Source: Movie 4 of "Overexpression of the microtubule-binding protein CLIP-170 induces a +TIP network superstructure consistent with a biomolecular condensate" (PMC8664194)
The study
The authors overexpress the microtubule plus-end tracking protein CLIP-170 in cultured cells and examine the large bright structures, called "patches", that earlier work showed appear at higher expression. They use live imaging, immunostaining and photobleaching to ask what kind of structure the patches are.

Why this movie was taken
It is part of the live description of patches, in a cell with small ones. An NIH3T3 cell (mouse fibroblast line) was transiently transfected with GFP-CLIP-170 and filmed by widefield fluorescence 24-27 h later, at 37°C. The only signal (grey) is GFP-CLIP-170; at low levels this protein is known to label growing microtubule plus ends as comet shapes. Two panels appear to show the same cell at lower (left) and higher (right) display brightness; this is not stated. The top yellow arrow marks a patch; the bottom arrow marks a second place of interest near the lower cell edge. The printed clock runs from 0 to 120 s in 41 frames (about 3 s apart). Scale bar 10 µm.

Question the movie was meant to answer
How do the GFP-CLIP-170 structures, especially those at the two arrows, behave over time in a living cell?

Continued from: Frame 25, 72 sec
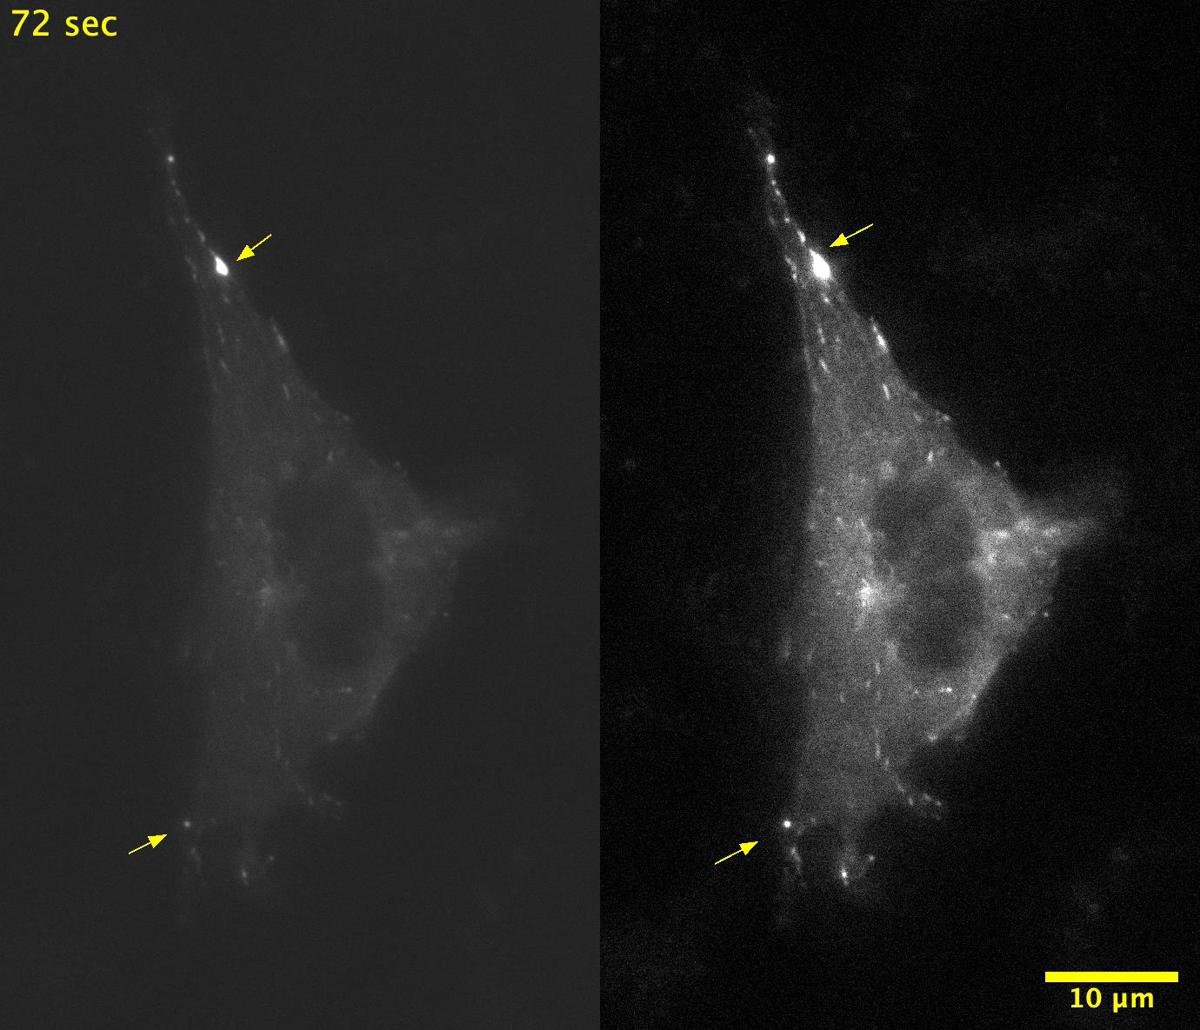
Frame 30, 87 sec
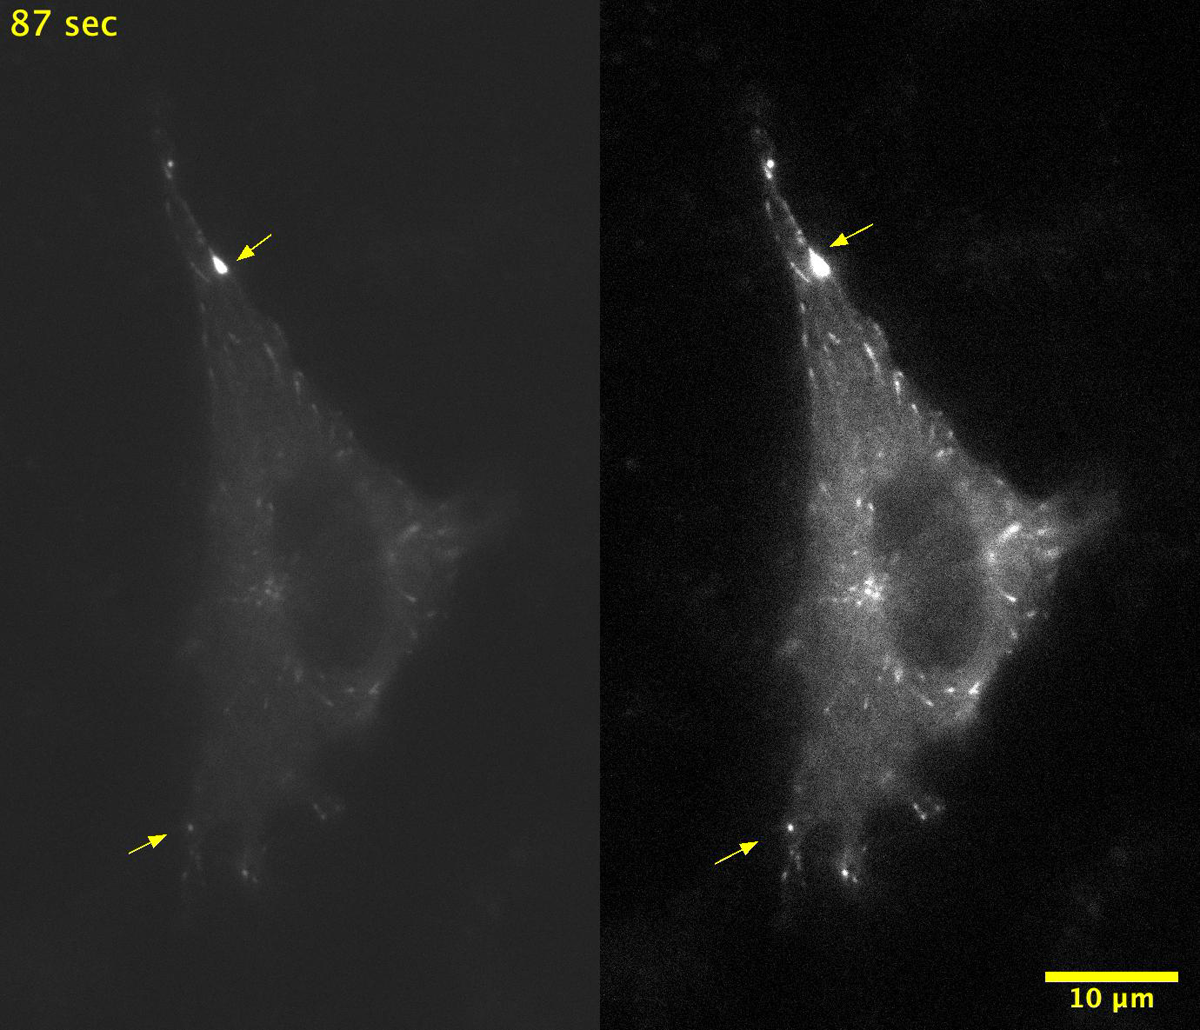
The patch stays put while microtubules grow past it, and it remains drawn out. It broadens only partly at 78-84 s, then lengthens again to about 1.5 µm and tapers toward the process at 87 s. This still fits a soft body, but labelled ends passing close beside it could add to the irregular outline, and neither fusion nor fission is resolved.

Farther down the margin, the elongated spot breaks up and fades from 81 s, while the comet behind it advances about 3 µm in 15 s (0.2 µm/s). The spot was therefore probably a temporary crowd of plus ends. In the process, a growing end advances steadily at about 0.1 µm/s and comes to lie beside the tip spot by 87 s, so the pair there arises by arrival, not by a split. The tip spot itself has crept about 1.5 µm toward the cell body since the start.

Distinct comets return at the lateral corner, so the earlier haze does not show lasting growth arrest; refocusing may contribute, because the nuclear outline also changes. From 75 s a bright streak also arcs out of the hazy spot beside the nucleus, as if microtubules run through or start near it. The centrosome sends out more comets again. At the lower arrow, the spot shifts by only about 0.4 µm, supporting a small persistent accumulation that can move slightly with the edge.

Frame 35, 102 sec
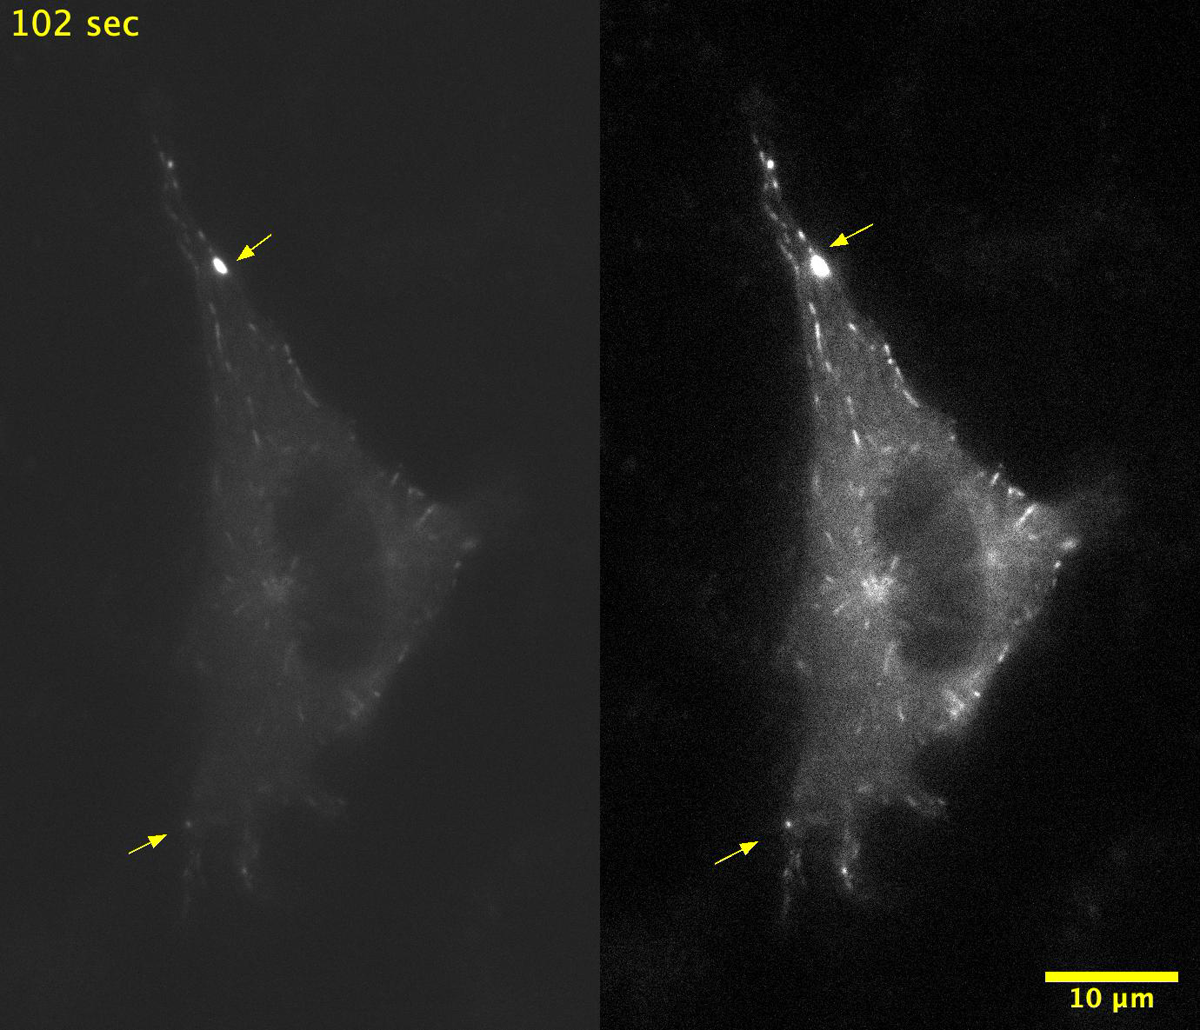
Microtubules now grow toward the process in files, with several plus ends following one another along shared tracks. Lines of comets form between the nucleus and the process from about 96 s, and one file on the near margin stretches out while its ends advance at roughly 0.16-0.19 µm/s. They are probably growing beside existing microtubules. The centrosome shows a well-formed star of comets at 96-99 s, a probable new round of starts.

The patch stays put and loses its tail between 93 and 102 s. Its body shortens to about 1.3 µm by 93-99 s and is a smooth, blunt oval, still about twice as long as wide, at 102 s. Separate spots lie beyond it, so part of the taper may again have been passing ends.

In the process, spots now lie on both sides of the tip spot, which supports growing ends passing a small accumulation. The bright streak that began beside the nucleus lengthens slowly toward the lateral margin, as a growing end would. At the corner's edge, labelled spots hold for several seconds, probably as growth stalls.

At the lower arrow, the spot persists within about 0.3 µm while fainter ends change around it, but it has lost about a quarter of its brightness since 87 s.

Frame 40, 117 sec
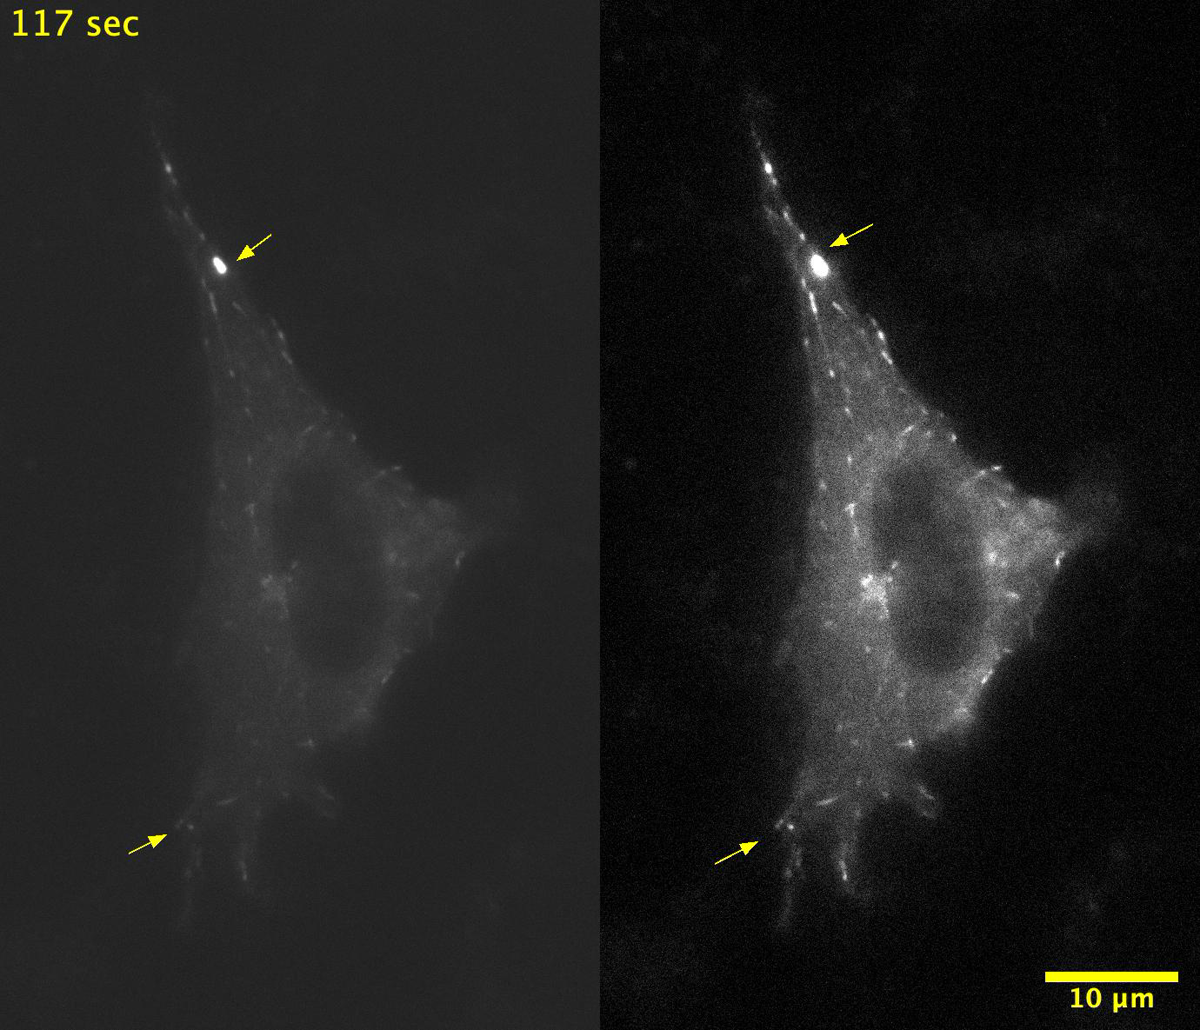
The patch deforms again in place. At 108-111 s it stretches into its longest form, a blunt rod about 1.55 µm long with a slight waist, and by 114 s it has shortened again to about 1.35 µm. The two ends never separate, so this is not a resolved fission, though two closely apposed bodies cannot be excluded. No tapered tail is present this time, so a comet overlapping the tip explains this shape less well than the earlier teardrops. The change suggests softness, but this movie cannot establish that the patch is fluid; photobleaching would test internal exchange directly.

Microtubule growth continues. The centrosome has a bright core with fewer comets than at 96-99 s, while other plus ends fan out around the nucleus. Files of comets still lead toward the process, although their spacing changes as individual ends grow and fade. On the upper side of the lateral corner, CLIP-170 gathers into one bright spot by about 111-114 s and has faded by 117 s, probably because ends stalled and lost their label; another labelled end remains at the corner's outer edge.

At the lower arrow, a labelled end comes down the margin from 108 s, reaches the persistent spot at 114 s and lies just outside it by 117 s. The pair therefore arises by arrival rather than by splitting. The spot itself keeps its place but continues to dim.

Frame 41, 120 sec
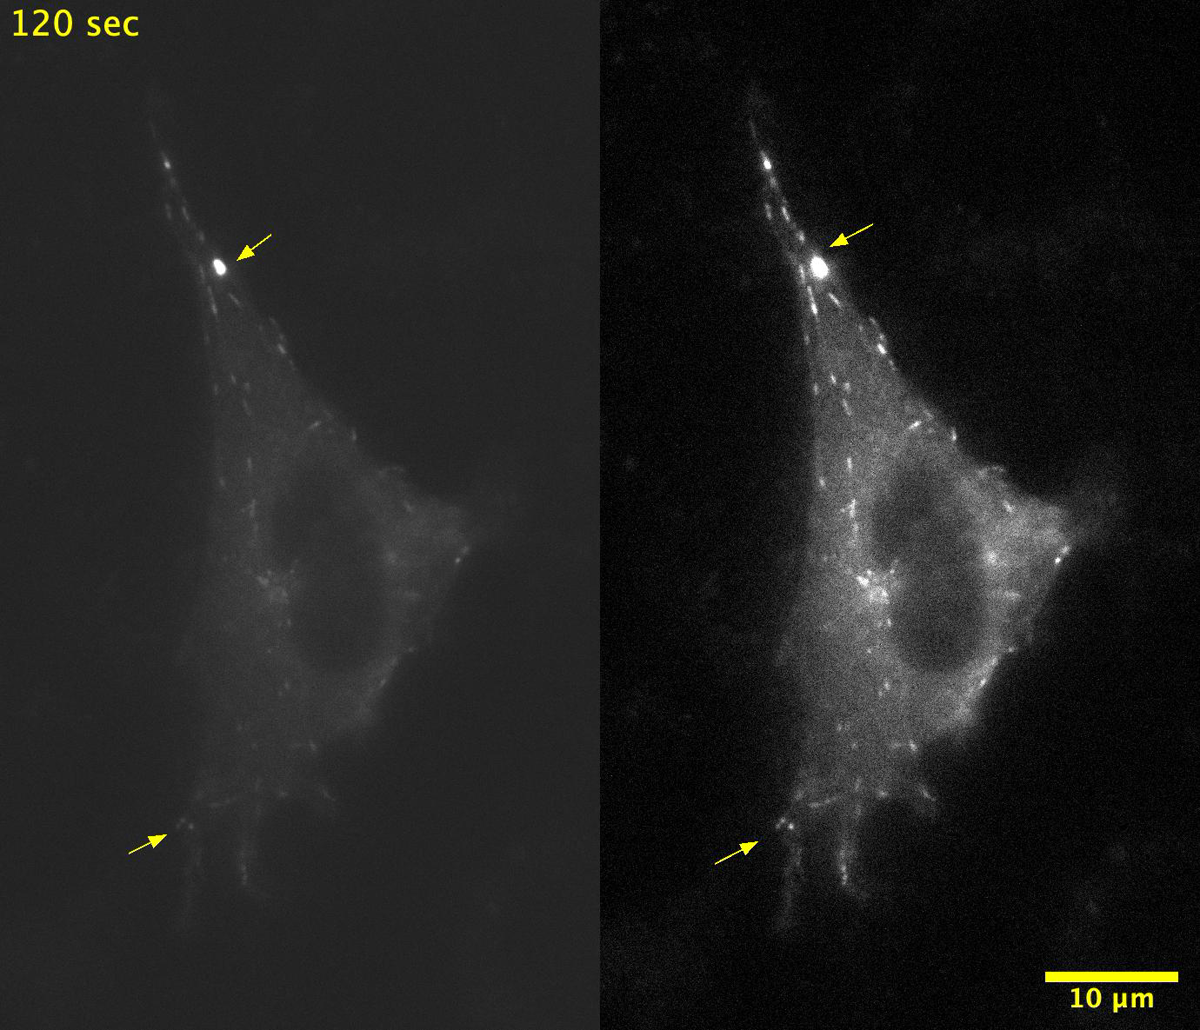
The patch keeps recovering from its stretched form: it shortens from about 1.4 to 1.2 µm and widens in 3 s, at constant area and without moving. A step this size matches those of its earlier rounding, so its shape is still changing as the movie ends.

Microtubules go on growing. Several small GFP-CLIP-170 spots now surround the centrosome, perhaps new starts, though one frame cannot show whether they move outward. Plus ends elsewhere keep growing, and one comet on the far margin advances about 0.7 µm toward the process, close to 0.2 µm/s. At the lateral corner, two labelled ends sit at the edge.

At the lower arrow, the pair of spots holds although a growing end would have moved about 0.5 µm, so the end that arrived beside the persistent spot has probably stalled at the edge.

Over two minutes, comets continually turn over while the patch persists. CLIP-170 therefore supports plus-end tracking and long-lived assemblies in the same cell. Reversible shape changes suggest a soft patch, but fluidity and composition remain untested here.

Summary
This fibroblast's microtubules grow out from a centrosome beside the nucleus. GFP-CLIP-170 marks their growing plus ends as comets that advance toward the process and margins, mostly at about 0.1-0.2 µm/s, from 0 to 120 s. In other work, CLIP-170 binds fresh ends through EB1 and the tail of tubulin (PMC3303835); comets here also appear and fade at the edges. Comets near the centrosome vary in number, most at 0 s, fewest at 60-72 s, with a clear star again at 96-99 s.

Despite overexpression, tracking continues alongside larger assemblies. The patch at the base of the process persists for two minutes, shifting only about half a micrometre. Its area stays nearly constant while its length varies between about 1.1 and 1.55 µm. It is drawn out at 0-6, 24-45, 72-90 and 102-117 s, most strongly as a waisted rod at 108-111 s, and is roundest at 12-18 and 51-66 s. Some thin tails, such as that at 45 s, are probably growing ends leaving its side. At the lower arrow, loose clusters become one compact spot by 27 s, which brightens, lasts to 120 s, and dims after about 80 s; an arriving end joins its side from 114 s.

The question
Partly answered. Comets are transient and advance, whereas the patch at the top arrow is long-lived, nearly stationary and reversibly deformable (compare 0, 18, 45, 57, 111 and 120 s). Length and width change in opposite directions at constant area, as in a soft body, although rotation or overlapping comets could mimic part of this. At the lower arrow, two clusters at 24 s are one brighter spot at 27 s. Merging would explain this best, but the intermediate step is not resolved at 3 s intervals. The later pair comes from a labelled end moving down the margin, not from splitting. No fission of the patch is resolved. The movie does not show whether either structure is liquid or membrane-bound. In other work, a yeast relative of CLIP-170 forms liquid droplets that need its CAP-Gly and tail regions (PMC11782662), so a condensate is a reasonable hypothesis.

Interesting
1. Several small spots in the process stay in place for tens of seconds while growing ends pass them: one between tip and patch at 0-54 s, another nearer the patch at 54-90 s. The tip spot creeps about 1.7 µm toward the cell body by 90 s and then nearly stops. They may be small assemblies, and the creeping one may be carried by retrograde flow or a motor. The positions and drift are clear, the cause uncertain. Co-image actin and tubulin, then inhibit myosin or dynein.

2. A hazy bright spot stays beside the nucleus, opposite the centrosome. A faint line across the nucleus joins it at 15-21 s, and a bright streak grows from it toward the margin at 75-102 s. It could be a place where microtubules cross a nuclear groove, a non-centrosomal nucleation site, a deeper patch or thicker cytoplasm. Confidence is low. Confocal sections with tubulin, γ-tubulin and nuclear-envelope markers, plus nocodazole washout, would distinguish these.

3. Comets leave the centrosome in varying numbers. Nucleation or microtubule release may fluctuate, perhaps altered by excess CLIP-170. Confidence is moderate for the variation and low for the cause: sharpness across the cell changes much less than at the centrosome, but dips near 69-72 s. Count EB3 comets in fast z-stacks across CLIP-170 expression levels, with a centrosome marker.

